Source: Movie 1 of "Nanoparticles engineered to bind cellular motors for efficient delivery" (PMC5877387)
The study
The authors coat small gold nanoparticles (core about 2.8 nm) with short synthetic peptides taken from the dynein-binding domains of viral proteins. They test what this does to the uptake, distribution and movement of the particles in several cultured cell lines, compared with particles carrying a peptide that does not bind dynein.

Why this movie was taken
It gives a general view of the particles in live human embryonic kidney 293T cells. The cells were incubated for 1.5 h with 0.2 mg/ml of nanoparticles carrying DynPro, a peptide from the African swine fever virus protein p54, with an octa-arginine tail to help uptake. Red is the TAMRA dye on the peptide, so it reports the labelled particles; grey appears to be the transmitted-light image of the cells. Single panel, live confocal time-lapse, about 7 min in 35 frames (roughly 12 s apart if evenly spaced), with a clock at lower left. Scale bar 10 µm. The last frame of the file looks corrupted, with scrambled lines and colours.

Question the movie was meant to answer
Where are the labelled particles in and around the cells, and does their position change over time, and if so how?

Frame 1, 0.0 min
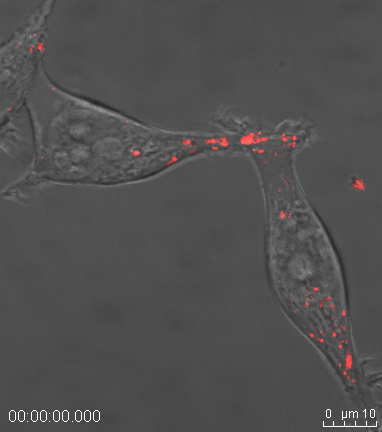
These human embryonic kidney cells take up peptide-coated gold particles and may then move them along their cytoskeleton. In other work, octa-arginine sticks to negatively charged surface proteoglycans and promotes endocytosis. Endosomes then travel on microtubules, with dynein pulling mainly toward the microtubule-organising centre, usually near the nucleus, and kinesins mostly pulling outward. DynPro is meant to engage dynein, but it can do so only if it reaches the cytosol; a peptide enclosed in an endosome would ride on whatever motors that vesicle recruits.

After 1.5 h, the cells are elongated and attached, with ruffled or fringed membrane at some ends and no obvious blebbing. TAMRA is in discrete spots rather than spread through the cytoplasm. Each spot must contain many of these tiny particles, probably in endosomes or as surface clusters. The largest clusters lie along the narrow process of one cell, where it meets its neighbour. That neighbour also holds many spots between its nuclear region and its far tapered end, while the nuclear areas, marked by nucleolus-like bodies, are largely clear. One aggregate lies outside the cells, so TAMRA alone does not prove uptake. The distribution is therefore not yet mainly perinuclear, and only later frames can reveal movement or its direction.

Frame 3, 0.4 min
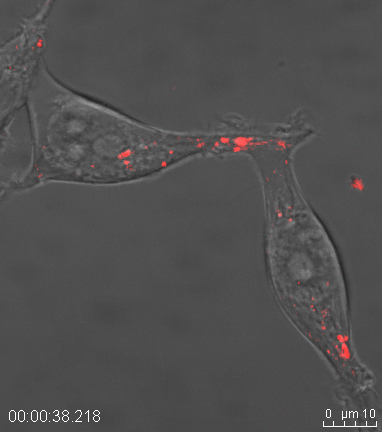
The cells are rearranging their particle cargo within seconds, but not all in one direction. In the first cell, some TAMRA clusters move from the process toward the cell body. One near the lower edge covers about 2 µm in the first 19 s by the movie's clock, then nearly stops. Another group shifts to the nuclear margin, where it looks larger by 38 s. The largest cluster in the process also moves inward by about 1 µm, then stays put. The extracellular aggregate barely moves, so stage drift does not explain this.

Such runs and pauses would fit endosomes pulled along microtubules by dynein, but they do not show that DynPro recruits the motor. In the neighbour, scattered spots thin out while a larger cluster appears near the tapered end, away from the nucleus. Outward transport or clustering could do this, as could spots changing focal plane; matching spots across 19 s gaps is provisional. The membrane ruffles also change shape, probably through actin turnover.

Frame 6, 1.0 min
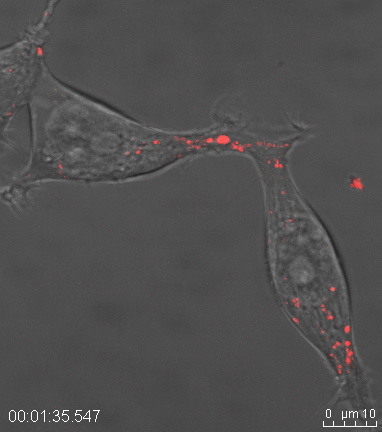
The cells keep redistributing their TAMRA cargo, but without a net move toward the nucleus. The largest cluster in the first cell's process resumes its inward trip, covering about 3 µm in the first 38 s and then almost stopping. At about 0.1 µm/s or less, this is slower than typical dynein runs in other cells, so it could be a bulky endosome cluster pulled by opposing motors or held up in the narrow process. The extracellular aggregate still stays in place.

The inward and outward gatherings in my last note were short-lived. The group at the nuclear margin is reduced to small spots within 19 s, and the neighbour's tapered-end cluster breaks into separate spots lined up along the cell's axis. Vesicles parting along microtubules would fit, though some may have left the focal plane.

At the junction, a curved file of spots briefly points into the neighbour's neck, where a small cluster then appears. Without a visible cell boundary, this does not show transfer between cells.

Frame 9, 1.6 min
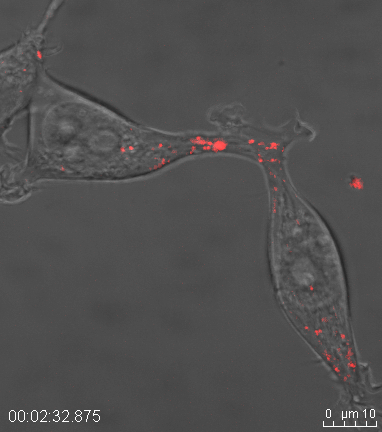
The cells keep shuttling their small cargo while the bulkiest cluster stays held in the process. Over these 57 s by the clock, the largest cluster shifts inward by a micron or two, slips partly back and ends within about 1.5 µm of its start, as expected if opposing motors balance or it is tethered or too large to pass. Smaller TAMRA spots gather on its nuclear side.

In the neighbour's neck, spots line up in a narrow file along the cell axis, and its leading group seems to creep some 2–3 µm toward the nucleus in 38 s. A shared microtubule track, probably with dynein pulling, would explain this, though spot identity is uncertain. Meanwhile the tapered end stays loaded.

One spot sits beside the nucleolus-like body for two frames. It could lie above or below the nucleus, so nuclear entry is not shown. The first cell's nuclear outline is now sharper, suggesting changed focus, which could also explain the group lost from the neighbour's nuclear flank.

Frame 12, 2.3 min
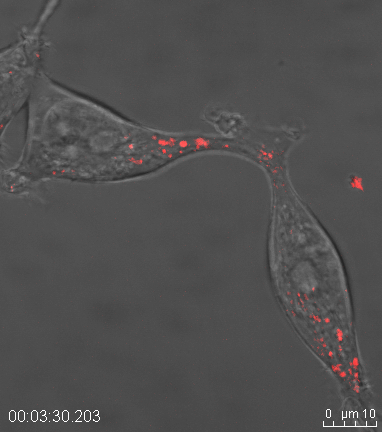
The first cell is now hauling even its bulkiest cargo toward the nucleus. The largest TAMRA cluster moves inward by about 3–4 µm over 57 s on the clock: some 2 µm in the first 19 s, a pause, then another run. This weakens my idea that it is tethered or too large to pass. A compact round body appears on its nuclear side and travels inward too, while the largest cluster becomes more irregular. Linked endosomes separating under dynein-biased pulling would fit, but regrouping of nearby vesicles is equally possible. A lower group also seems to approach the cell body.

The neighbour behaves differently. The file in its neck withdraws toward the junction or leaves focus, so its earlier creep inward did not last. On the other side, spots line up between nucleus and tapered end, but large clusters remain at the tip. Opposing motors probably still share this cargo; its blurrier nucleolus-like body suggests that changing focus also contributes. The extracellular aggregate stays put.

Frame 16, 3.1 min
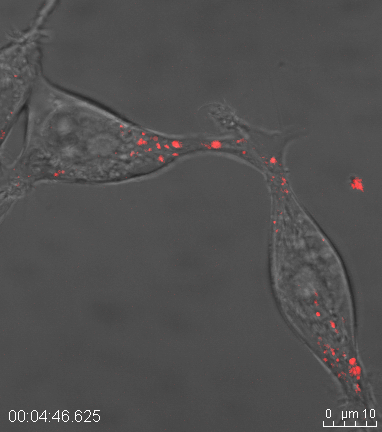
The first cell reverses its bulkiest cargo, so the inward haul in my last note was only a temporary run. Over 76 s by the clock, the largest TAMRA cluster moves about 3 µm back toward the junction, mostly in the last 38 s. The rounder body on its nuclear side, if it is the same one, goes about 1 µm inward and then stalls. Opposite moves in one process argue against the process simply stretching or contracting. Two endosome groups, one pulled by kinesin and the other by dynein or held in place, would explain this.

In the neighbour's neck, spots draw out into a file toward the nucleus. By the end a few lie about 5 µm beyond the earlier front, roughly 0.3 µm/s if they are the same spots, while a bright body remains at the junction. The tapered end stays loaded, its spots ending in a compact cluster, and the extracellular aggregate stays put. The traffic is therefore still bidirectional, without lasting perinuclear accumulation.

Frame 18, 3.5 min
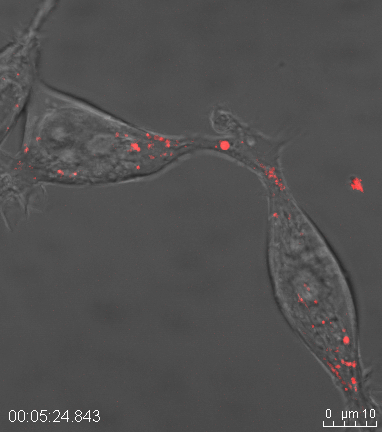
The first cell keeps separating its cargo in both directions, again without settling it at the nucleus. The largest TAMRA cluster runs about 2 µm farther toward the junction in 19 s by the clock, then slips back slightly and ends as a compact, nearly round body. Its endosomes may be packing together or fusing, though changed focus could also round it. The body on its nuclear side moves about 2 µm inward, then gives way to small spots, so the stall I noted was only a pause.

In the neighbour's neck, the leading spots retreat about 1.5 µm toward the junction and stop, while the bright junction body is replaced by a file of smaller spots. The dense tapered-end cluster loosens, and a bright spot appears about 4–5 µm nearer the nucleus, possibly after a dynein-driven run. A few spots and a short streak overlie the nuclear region, but cytoplasm above or below could hold them. The extracellular aggregate stays put.

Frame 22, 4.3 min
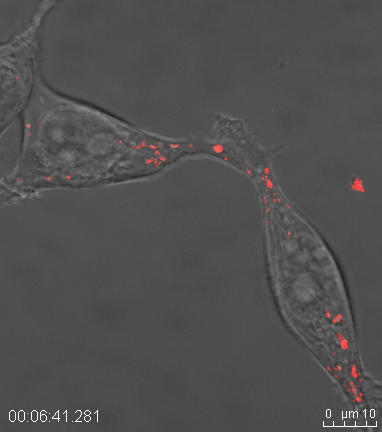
The cells keep reshuffling cargo in both directions, and the process is remodelling too. The largest TAMRA cluster creeps only about 1.4 µm toward the first cell's nucleus in 76 s by the clock. The neighbour's neck shifts the same way by about as much while the extracellular aggregate stays put, so the deforming process may carry this cluster without a motor run. Smaller spots leave the nuclear margin, return, then gather at the process base and string into it.

An unlabelled round vesicle moves the opposite way, about 5–6 µm from beside the ruffle into the neighbour's neck. It could be a macropinosome, since ruffles form these in other cells; without TAMRA, it suggests traffic here need not depend on DynPro.

In the neck, spots pack into a bright body that holds its place. Beyond the nucleus, clusters now reach from the still-loaded tip to the nuclear flank, perhaps by dynein pulling. The spots over the nucleus disappear within 38 s, giving no support for nuclear entry.

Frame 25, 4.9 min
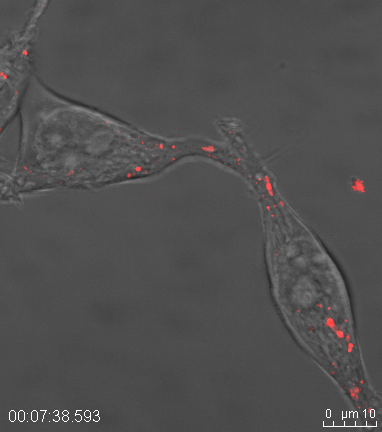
The neighbour now brings bulky cargo closer to its nucleus on the tapered side, the clearest gathering there so far. For 38 s by the clock, its large TAMRA body barely moves while small spots fan out toward the nucleolus-like body. In the next 19 s, that body's position empties and three bodies appear: one about 1.5 µm to its side, the others about 3 and 5.5 µm nearer the nucleus. If one of these two is the same body, it moved at roughly 0.15–0.3 µm/s, consistent with dynein pulling an endosome after a pause. A cluster coming apart, small endosomes gathering or a focus change could also explain it, and this does not show that DynPro recruited the motor. The thinner signal at the tip may be cargo leaving focus, not cargo leaving the tip.

The first cell's largest cluster creeps steadily inward by about 2 µm over 57 s. It looks smaller and stretched along the process, but a cluster slipping out of the focal plane would look the same, so loss of vesicles is not shown. The group at the process base disperses, and two spots end along the lower edge, nearer the nucleus. The bright neck body stays put, ending stretched along the neck, so transport remains local and intermittent, while the ruffle narrows, probably through actin turnover.

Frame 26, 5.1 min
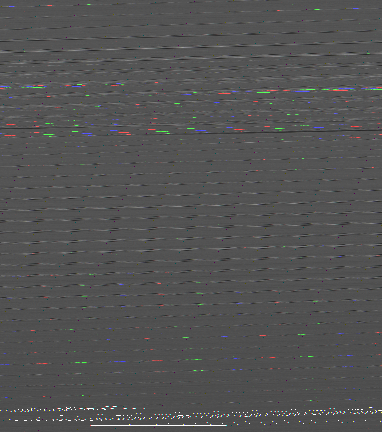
The cells hold their TAMRA cargo at more than one depth, which this frame shows by returning to an earlier moment. Its image lines are only displaced: put back in register, they give the same cells at 7:00 on the clock, a time already seen, with the same membrane outline but sharper dark edges and a different set of spots. It is therefore most likely a second focal plane, not a later event.

In the first cell, the largest cluster sits at the same place in the process but covers more than twice the area, so its bulk lies nearer this plane and its apparent shrinking in the other plane need not mean that it sheds vesicles. A file of smaller spots links it to the process base, much fuller than at this moment in the other plane, as expected for endosomes spread along microtubules through the depth of the process.

The bright neck body is present in both planes. The neighbour's large tapered-side body is missing here, although the tip is well loaded. Spots that vanish between frames may therefore only change depth, which weakens any run inferred from one plane. Both cells are still attached and elongated, with their cargo in discrete spots.

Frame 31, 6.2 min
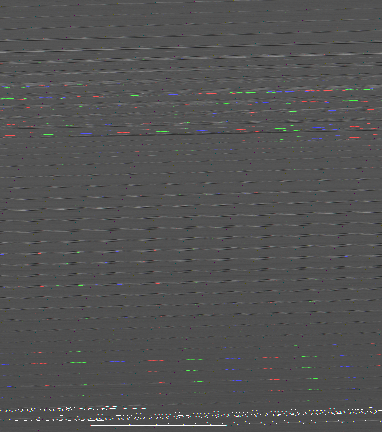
The neighbour does not keep its gathering beside the nucleus. With the displaced lines of these frames back in register, the clock runs from 7:19 to 8:35, so the first two repeat moments already seen, in the second plane. There too the large tapered-side body lies still at 7:19 and has shifted almost 2 µm toward the nucleus by 7:38. Two planes agreeing make this a real move, though the 5.5 µm shift appears only in the other plane. By 7:57 the body is gone, and TAMRA between nucleus and tip drops to about a third while the tip and the extracellular aggregate barely change. Two bodies return on that flank at 8:16, then thin to small spots. Reversal toward the tip or a change of depth could explain this; either way nothing lasting collects there.

The first cell behaves differently: its largest cluster creeps inward at every step, about 2.4 µm since 7:00, and stays compact, about 2 µm across. Smaller spots collect on its nuclear side, along the lower edge of the process. Dynein outpulling kinesin on a bulky or crowded cargo would fit so slow a drift. In the neck, the bright body shrinks to a file of small spots after 7:57, and spots over the nucleolus-like body again come and go.

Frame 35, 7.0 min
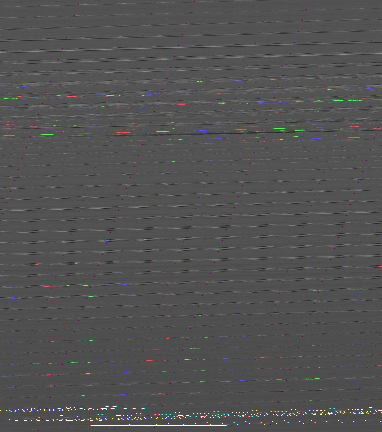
The first cell now hauls its largest cluster out of the narrow process and into the widening process base, the longest inward run so far. With the displaced lines back in register, these frames run from 8:55 to 9:52. The cluster covers about 4 µm in 57 s without a reversal, in steps that lengthen from about 1.2 to 1.7 µm, or 0.06–0.09 µm/s. The process base stays in place and the neighbour's neck shifts only about 1 µm the same way, so the deforming process cannot carry the cluster this far. Dynein winning over kinesin on one large endosome or a tight group is the likeliest cause. In other work, vesicles carrying only these opposing motors also show runs, pauses and reversals (PMC10662051), so DynPro need not be involved. The cluster ends well short of the nucleus, with smaller spots trailing toward the junction and others along the lower edge.

The neighbour keeps its cargo at the tip. Only scattered spots lie beside its nucleus until 9:52, when two bodies stand on the tapered side; whether they persist is unknown. The neck holds only small groups. At the junction, the ruffle gives way to fine finger-like protrusions, probably as its actin reorganises. Inward transport is thus clear for one large cargo, not for the particles as a whole.

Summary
These 293T cells keep most TAMRA-labelled particles in discrete clusters, probably endosomes moved along microtubules by opposing dynein and kinesin. At 0:00 by the movie's clock, clusters fill the first cell's process and the neighbour's tapered end. By 0:38 some have moved inward while others gather outward.

The last ten frames have displaced image lines but can be put back in register. They show a second focal plane, whose clock repeats 7:00–7:38 and then runs on to 9:52.

The largest process cluster runs inward until about 3:30, returns toward the junction until about 5:05, then creeps inward again and covers its last 4 µm between 8:55 and 9:52, ending in the process base. If it is one cluster throughout, it ends about 11 µm nearer the first cell's nucleolus. Deformation of the process contributes earlier, but not enough to explain the last run. Smaller files and groups form and disperse within tens of seconds.

In the neighbour, a large tapered-side body shifts about 2–3 µm toward the nucleus by 7:38, in both planes. It is gone from view at 7:57, while the tip stays loaded to the end.

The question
Particles lie in spots within the process, neck, tapered end and some nuclear flanks, with one nearly stationary aggregate outside (0:00, 2:33, 5:25, 9:52). Their distribution changes through short inward and outward shifts, pauses and regrouping. Net inward movement is clear only for the largest process cluster; the neighbour's gathering near its nucleus does not last in the plane imaged, and general perinuclear accumulation is not shown. The two planes hold different spots at the same moment, so many disappearances may be changes of depth, and spots overlying nuclei do not prove entry. Steps of 19 s make identities and speeds uncertain. Without a membrane marker, endosomal location is inferred, and without the non-binding peptide, DynPro's role is untested.

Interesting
1. The two cells draw apart: by 7:38 the neighbour's nucleolus has shifted about 4 µm and the first cell's about 2 µm away from the junction, and the broad connection narrows and curves. The neighbour's nucleolus then nearly stops. Tension between migrating cells, or late separation of daughters, could do this. The shape change is fairly certain, its cause is not. Membrane and tubulin labels with myosin inhibition would test it.

2. An unlabelled round vesicle travels about 5–6 µm from beside the ruffle into the neck between 5:25 and 6:41. A macropinosome moving without detectable cargo is plausible, with low to moderate confidence. Fluorescent dextran and macropinocytosis inhibitors would test its origin, and dynein or kinesin inhibition its transport.

3. The largest cluster moves slowly, 0.06–0.09 µm/s in its last run, yet speeds up as it leaves the narrow process. Crowding in the narrow part, or kinesins letting go one by one, could hold it back and then release it; confidence is low. At 7:38 it looks small and stretched in one plane but large and compact in the other, so single-plane shape says little about fusion or splitting. Fast volumetric imaging with Rab5, Rab7 and LAMP1 markers, dynein inhibition and the non-binding peptide would distinguish these.

